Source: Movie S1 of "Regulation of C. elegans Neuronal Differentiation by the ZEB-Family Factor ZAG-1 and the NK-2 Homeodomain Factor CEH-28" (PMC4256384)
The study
The authors ask how two transcription factors, ZAG-1 and CEH-28, contribute to differentiation of the pharyngeal motor neuron M4 in C. elegans. They compare reporter expression and feeding movements in wild-type and mutant animals, with and without drugs.

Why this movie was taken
It is the untreated wild-type (N2) reference for the feeding movies. One first-stage (L1) larva, hatched without food, was suspended in M9 buffer with OP50 bacteria and imaged under a coverslip on a 2% agarose pad. Single panel, transmitted light (looks like DIC), with no fluorescent marker. The pharynx is the muscular feeding tube at the front of the gut; its narrow central region is the isthmus. The paper distinguishes pumps (simultaneous contraction of anterior and very posterior pharyngeal muscles, opening the lumen) from peristalsis (a wave-like contraction in the isthmus). Recorded at 25 frames/s and played at 5 frames/s (1/5 speed), so 0.04 s between frames if none were dropped; 55 frames. No clock, labels or scale bar are visible in the frames supplied.

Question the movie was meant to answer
Which parts of the pharynx move in an untreated wild-type larva, when, and how are the movements related in time?

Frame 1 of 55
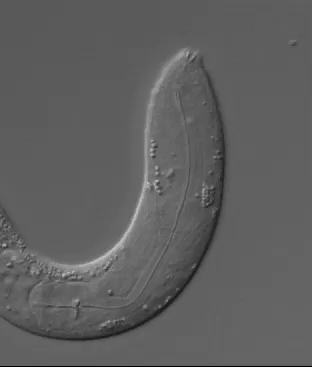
The pharynx of this L1 larva is a tube of radially oriented muscle around a cuticle-lined lumen. It runs from the mouth through the corpus, the narrow isthmus and the rounded terminal bulb, where the grinder sits, to the granule-filled intestine. When the muscle contracts, it pulls the lumen open; when it relaxes, the lumen springs shut. From other work, a pump opens the corpus, anterior isthmus and terminal bulb nearly together, drawing in liquid and bacteria, and relaxation expels the liquid while trapping the bacteria. The posterior isthmus normally stays closed during the pump, then, after only some pumps, carries food back to the grinder in a travelling wave of opening. The motor neuron M4 drives that peristalsis, whereas MC sets pumping rate. Neither neuron can be identified here, so the movie reads out muscle behaviour and gives the untreated baseline for the mutants.

At this moment the pharyngeal muscles appear relaxed: the lumen is a thin, closed line along the corpus and isthmus, and it stays narrow through the terminal bulb, with the grinder plates together midway along it. No bolus or local opening marks a wave in the isthmus. One frame cannot tell a brief pause between pumps from longer inactivity.

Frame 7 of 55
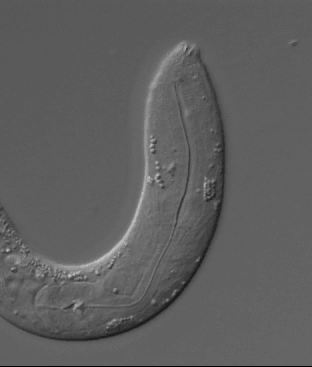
The pharynx leaves rest and begins a pump, with its two ends contracting almost together. The terminal bulb changes first, but only slightly: from about frame 3 the lumen just behind the grinder bends and darkens while the grinder plates hold their place, perhaps as weak muscle tension builds. The corpus muscle then contracts abruptly at frame 6, about 0.2 s into the record, and within one frame interval its lumen becomes a thick, dark line along nearly its whole length, as expected if radial muscle pulls its walls apart. At frame 7 it is wider still, and only now do the grinder plates tilt and swing backward, about one frame (0.04 s) behind the corpus, as a dark gap opens behind them.

The posterior isthmus lumen remains a thin, closed line, so no peristaltic wave is visible. This fits a muscle action potential spreading through electrically coupled muscle, probably triggered by MC or arising in the muscle itself. The head also slides slightly forward, but that alone would not change the corpus and grinder while sparing the isthmus.

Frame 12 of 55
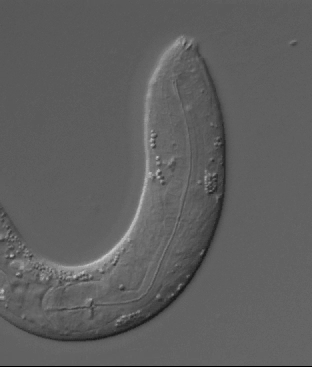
The pump peaks and ends, as the pharyngeal muscle relaxes and lets the lumen spring shut. Contraction continues for one or two frames: the corpus lumen is widest near frames 7 and 8, though still narrow, while the terminal bulb keeps pulling the grinder plates backward until about frame 9. By then the anterior corpus is already closing, with a darker, slightly open stretch remaining toward the anterior isthmus. The grinder swings back over the next two frames, and by frame 11 its plates have realigned. The whole pump took roughly 0.2 to 0.25 s.

The corpus therefore relaxes a frame or two before the terminal bulb. In other work, the motor neuron M3 shortens corpus contraction and muscle potassium channels drive repolarisation, and a lag in anterior isthmus closure helps trap bacteria while liquid is expelled. Similar control is likely here, but no bacteria can be followed.

The posterior isthmus stays closed throughout, so no peristalsis has followed the pump so far.

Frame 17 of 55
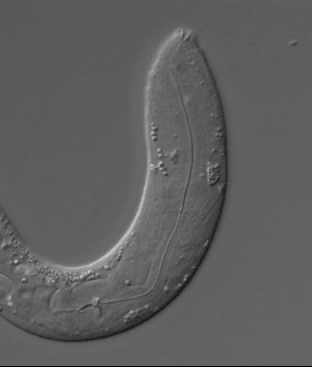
After a short rest, the pharynx appears to begin a second pump. The corpus muscle stays relaxed through frame 16; then, within one frame interval, its lumen becomes a darker line along nearly its whole length, ending near the junction with the isthmus. Such an abrupt, extended change fits an action potential spreading through electrically coupled muscle. It comes about 0.4 to 0.5 s after the first pump began, an interval of roughly two pumps per second, though one interval does not establish a rate.

The terminal bulb changes earlier and more gradually: from about frame 13, the lumen just behind the grinder bends and darkens, while the plates remain near mid-bulb without the large backward swing of the first pump. This could be weak muscle tension, or strain as the larva slides forward.

The posterior isthmus lumen remains thin, with no travelling opening, so the first pump passed without visible peristalsis. In other work, M4-driven peristalsis follows only some pumps, so this gap does not suggest an M4 defect.

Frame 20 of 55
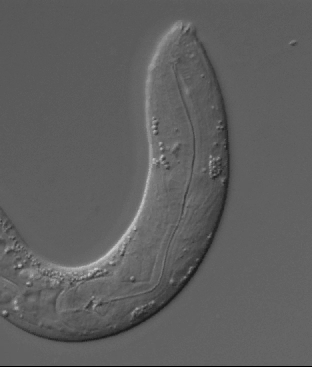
The second pump is confirmed, as corpus and terminal bulb muscle contract in overlapping phases. The corpus lumen keeps widening through frame 18 and is widest around frame 19, about 0.08 s after it began to open. By frame 20 it is narrowing, most clearly toward the front, while a darker stretch persists toward the anterior isthmus.

The terminal bulb runs later: its grinder plates tilt and shift backward relative to the bulb from about frame 18, and at frame 20 they are still pulled back. This backward swing follows corpus opening, so the earlier bending behind the grinder was probably slack, strain or weak tension rather than the main bulb contraction.

The corpus again begins relaxing before the bulb, repeating the first pump's order. That fits regionally different action potential durations, with M3 possibly shortening the corpus phase, though neither voltage nor M3 activity is measured.

The posterior isthmus lumen stays thin, with no peristaltic wave.

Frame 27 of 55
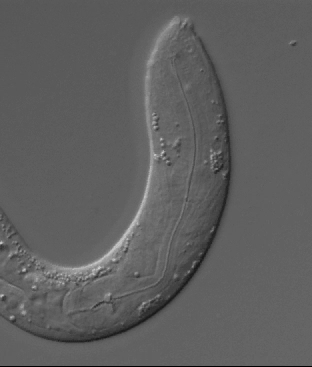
The second pump ends and the pharynx rests, possibly with a third just beginning. The corpus muscle has relaxed by frame 21, its lumen again a thin line, while the grinder plates are still swinging forward; they realign at frame 22, so the bulb again finishes a frame or so later. From corpus opening, this pump took about 0.2 s, like the first.

From frame 23 the corpus stays quiet, but the lumen just behind the grinder gradually bends and darkens, most clearly by frame 27, while the plates make no large backward swing. The same slow change preceded the second pump, so it may be a recurring part of the bulb's cycle, such as weak tension building before the full contraction. Strain remains possible because the larva is still sliding forward. At frame 27 the mid-corpus lumen looks slightly darker, too little to call a pump yet.

The posterior isthmus lumen stays closed, so neither pump has been followed by visible peristalsis.

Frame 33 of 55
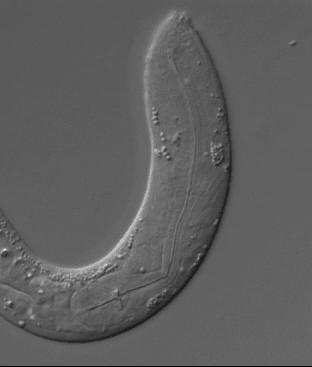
The pharynx completes a third pump, and this one leads into a peristalsis in the isthmus. The faint mid-corpus darkening at frame 27 was the pump's start: by frame 28 the corpus muscle has opened the lumen along nearly its whole length, it stays wide through frame 30, and it has closed by 31. The terminal bulb again runs about a frame later, its grinder plates pulled back at frames 29 to 31 and realigned by 33.

As the corpus closes, the anterior isthmus lumen is still open at frame 31. At 32 it has closed and the opening has moved past mid-isthmus; at 33 the posterior isthmus is a thick, dark line from its bend to the front of the grinder, while the isthmus ahead of it is a thin, closed line again. Opening that shifts toward the bulb while the muscle in front relaxes is what defines peristalsis, and neither earlier pump showed it. In other work this wave carries trapped bacteria to the grinder and needs M4 (PMC6499512), so M4 probably drove it here, though neither its activity nor any bacteria can be seen. The isthmus also takes a sharper kink as its posterior part opens.

Corpus onset comes about 0.4 s after the second pump's, consistent with MC or intrinsic muscle pacing.

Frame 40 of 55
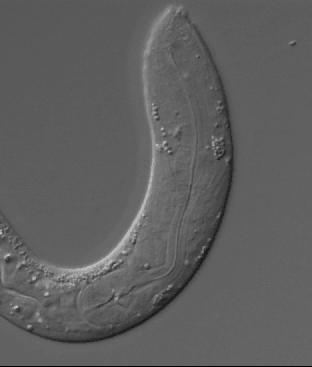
The peristalsis finishes and the pharynx makes a fourth pump almost at once. At frames 34 and 35 the posterior isthmus muscle still holds its lumen open, a thick line from near the bend to the grinder, but the rear of the opening is moving toward the bulb: the muscle at the bend has relaxed by frame 36, leaving only the stretch nearest the bulb dark. The isthmus loses its sharp kink at the same moment, so the kink probably came from the contracting posterior isthmus. The wave thus occupied the posterior isthmus for roughly 0.15 to 0.2 s; in other untreated wild-type L1 larvae peristalsis averaged about 0.11 s and followed about one pump in seven (PMC6499512).

The corpus muscle is relaxed through frame 35, begins to open its lumen at 36, as the wave ends, holds it wide at 37 and 38, and has largely relaxed by 39. The terminal bulb follows a frame behind, its grinder plates pulled back from 37 and still back at 40. The bend behind the grinder appears at 35, before the corpus opens, as before earlier pumps. The anterior isthmus stays open through 40, after the corpus has closed, which in other work helps trap bacteria there. Corpus onset comes about 0.36 s after the third.

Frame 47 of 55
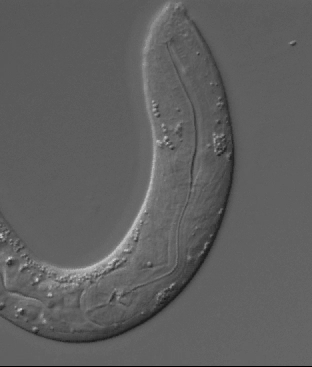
The pharynx rests briefly, then fires a fifth pump. The terminal bulb muscle finishes relaxing, with the grinder plates realigned by frame 41 and the corpus lumen a thin line through 44. By frames 44 and 45 the lumen behind the grinder has bent and darkened again, and at 45 the corpus lumen begins to darken. The corpus is then clearly open along nearly its whole length at 46 and 47, while the grinder plates swing backward. The bulb's early bend thus again precedes corpus opening, and its main swing follows. Corpus onset comes about 0.36 s after the fourth, keeping the rhythm near 2.5 pumps per second.

After the fourth pump, the lumen just in front of the grinder is darker and thicker at frames 40 to 42, then fades. Unlike the opening after the third pump, this patch stays next to the grinder: the isthmus at and ahead of the bend remains closed, and nothing travels into it. A shorter patch also appeared there as the plates realigned after the first and second pumps. The bulb's return stroke is therefore the likelier cause, perhaps with some opening or material left by the peristalsis, and a second, weak peristalsis is possible but not shown.

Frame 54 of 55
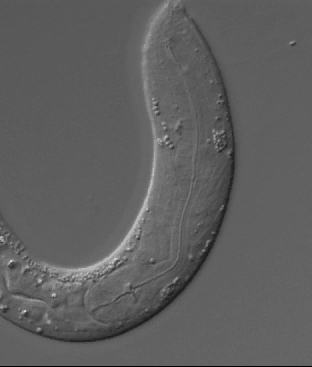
The fifth pump ends, and the pharynx returns to rest with the terminal bulb apparently already preparing the next one. The corpus muscle still holds its lumen open at frame 48 but has relaxed to a thin line by 49, while the grinder plates are still pulled backward at 49, almost back at 50 and realigned by 51. The corpus has thus relaxed before the bulb in all five pumps, probably because their action potentials differ in duration. From frame 52 the lumen behind the grinder bends again while the corpus stays closed, as it did before earlier pumps, so a sixth may be close.

Corpus onsets averaged about 0.4 s apart, about 2.5 pumps per second. As the plates realign at frame 50, the lumen just in front of the grinder darkens for about a frame and then fades, without a wave reaching it along the isthmus. That fits the bulb's return stroke, so this pump, unlike the third, was not followed by a clear peristalsis.

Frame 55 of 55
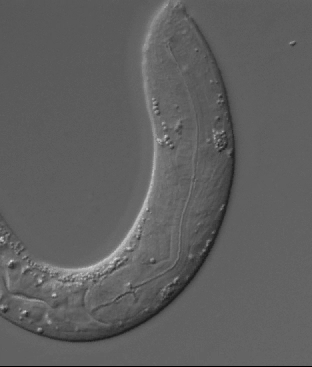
The pharynx is still between pumps as the movie ends, with the terminal bulb in the slow change that preceded each earlier pump. Over this single 0.04 s step, the lumen just behind the grinder stays bent and dark, while the grinder plates make no large backward swing. The corpus lumen remains a thin, closed line. This step alone shows little, but it continues the trend from frame 52, so the bulb muscle may be developing weak tension. About 0.4 s has passed since the fifth corpus opening began, so a sixth pump is due but not seen.

The posterior isthmus is also closed. This untreated larva therefore shows five fairly regular pumps in about 2.2 s, with the corpus relaxing before the bulb each time, and one clear peristalsis, after the third pump. One wave in five pumps fits other work in which wild-type peristalsis follows only some pumps, but so short a record cannot give a frequency.

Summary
The pharynx feeds by contracting radial muscle, which pulls its lumen open; relaxation lets the lumen close. Over about 2.2 s, assuming no dropped frames, this larva pumped five times and made one clear isthmus peristalsis. Corpus opening began near 0.2, 0.64, 1.04, 1.4 and 1.76 s, about 2.5 pumps per second, and each pump lasted roughly 0.2 to 0.25 s. That is about 150 per minute, below the 218 per minute averaged by untreated wild-type L1 larvae in another study (PMC6499512), though five pumps are too few to compare. In every pump the corpus opened along nearly its whole length, the terminal bulb muscle swung the grinder plates backward about a frame later, and the corpus relaxed first. The anterior isthmus opened and closed later than the corpus. After the third pump the opening travelled on: it passed mid-isthmus, held the posterior isthmus open and closed toward the bulb. Electrically coupled muscle paced by MC or by itself could explain the pumps, and M4 probably drove the peristalsis, but no neuron, voltage or bacteria could be followed. The movie ends at rest, with the bulb lumen bent as it was before each pump.

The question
The movie answers the question for this one larva. Pumping is clear: corpus and terminal bulb contract in overlapping phases (frames 6–11, 17–22, 27–33, 36–41 and 45–51), with the corpus opening about a frame before the bulb's main swing and relaxing before it each time. The anterior isthmus is still slightly open when the corpus has closed (frames 9–10, 21, 31, 39–40 and 49). Peristalsis follows only the third pump: the opening leaves the anterior isthmus at frame 31, reaches the posterior isthmus at 32, fills it from bend to grinder at 33–35 and has withdrawn toward the bulb at 36, just as the fourth pump begins. The posterior isthmus thus opens during the rest between pumps, roughly 0.2 s after the corpus. M4 activity, food transport and how often peristalsis occurs remain unanswered.

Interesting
1. The lumen behind the grinder bends gradually before all five pumps (frames 3–5, 13–16, 24–27, 35 and 44–45) and again at 52–55, but is straight at frame 1. The bulb may develop weak tension before its main contraction, or slack may return after each pump. Recurrence is fairly certain, its cause is not. Calcium imaging in bulb muscle, with an immobilised head, would separate these.

2. The corpus relaxes before the bulb in every pump. This probably reflects different action potential durations, perhaps with M3 shortening the corpus phase. The order is fairly certain, the mechanism inferred. Faster imaging with electropharyngeograms, after M3 ablation or in *avr-15* mutants, would test it.

3. Only the third of five similar pumps leads to a clear peristalsis. M4 may fire after only some pumps, or food trapped in the anterior isthmus may help trigger it. A shorter darkening in front of the grinder as the plates realign after the other pumps (frames 11, 22, 40–42 and 50) stays there and is probably the bulb's return stroke. The single wave is fairly certain, its trigger unknown. Longer recordings with M4 calcium imaging and fluorescent beads could link M4, peristalsis and food.

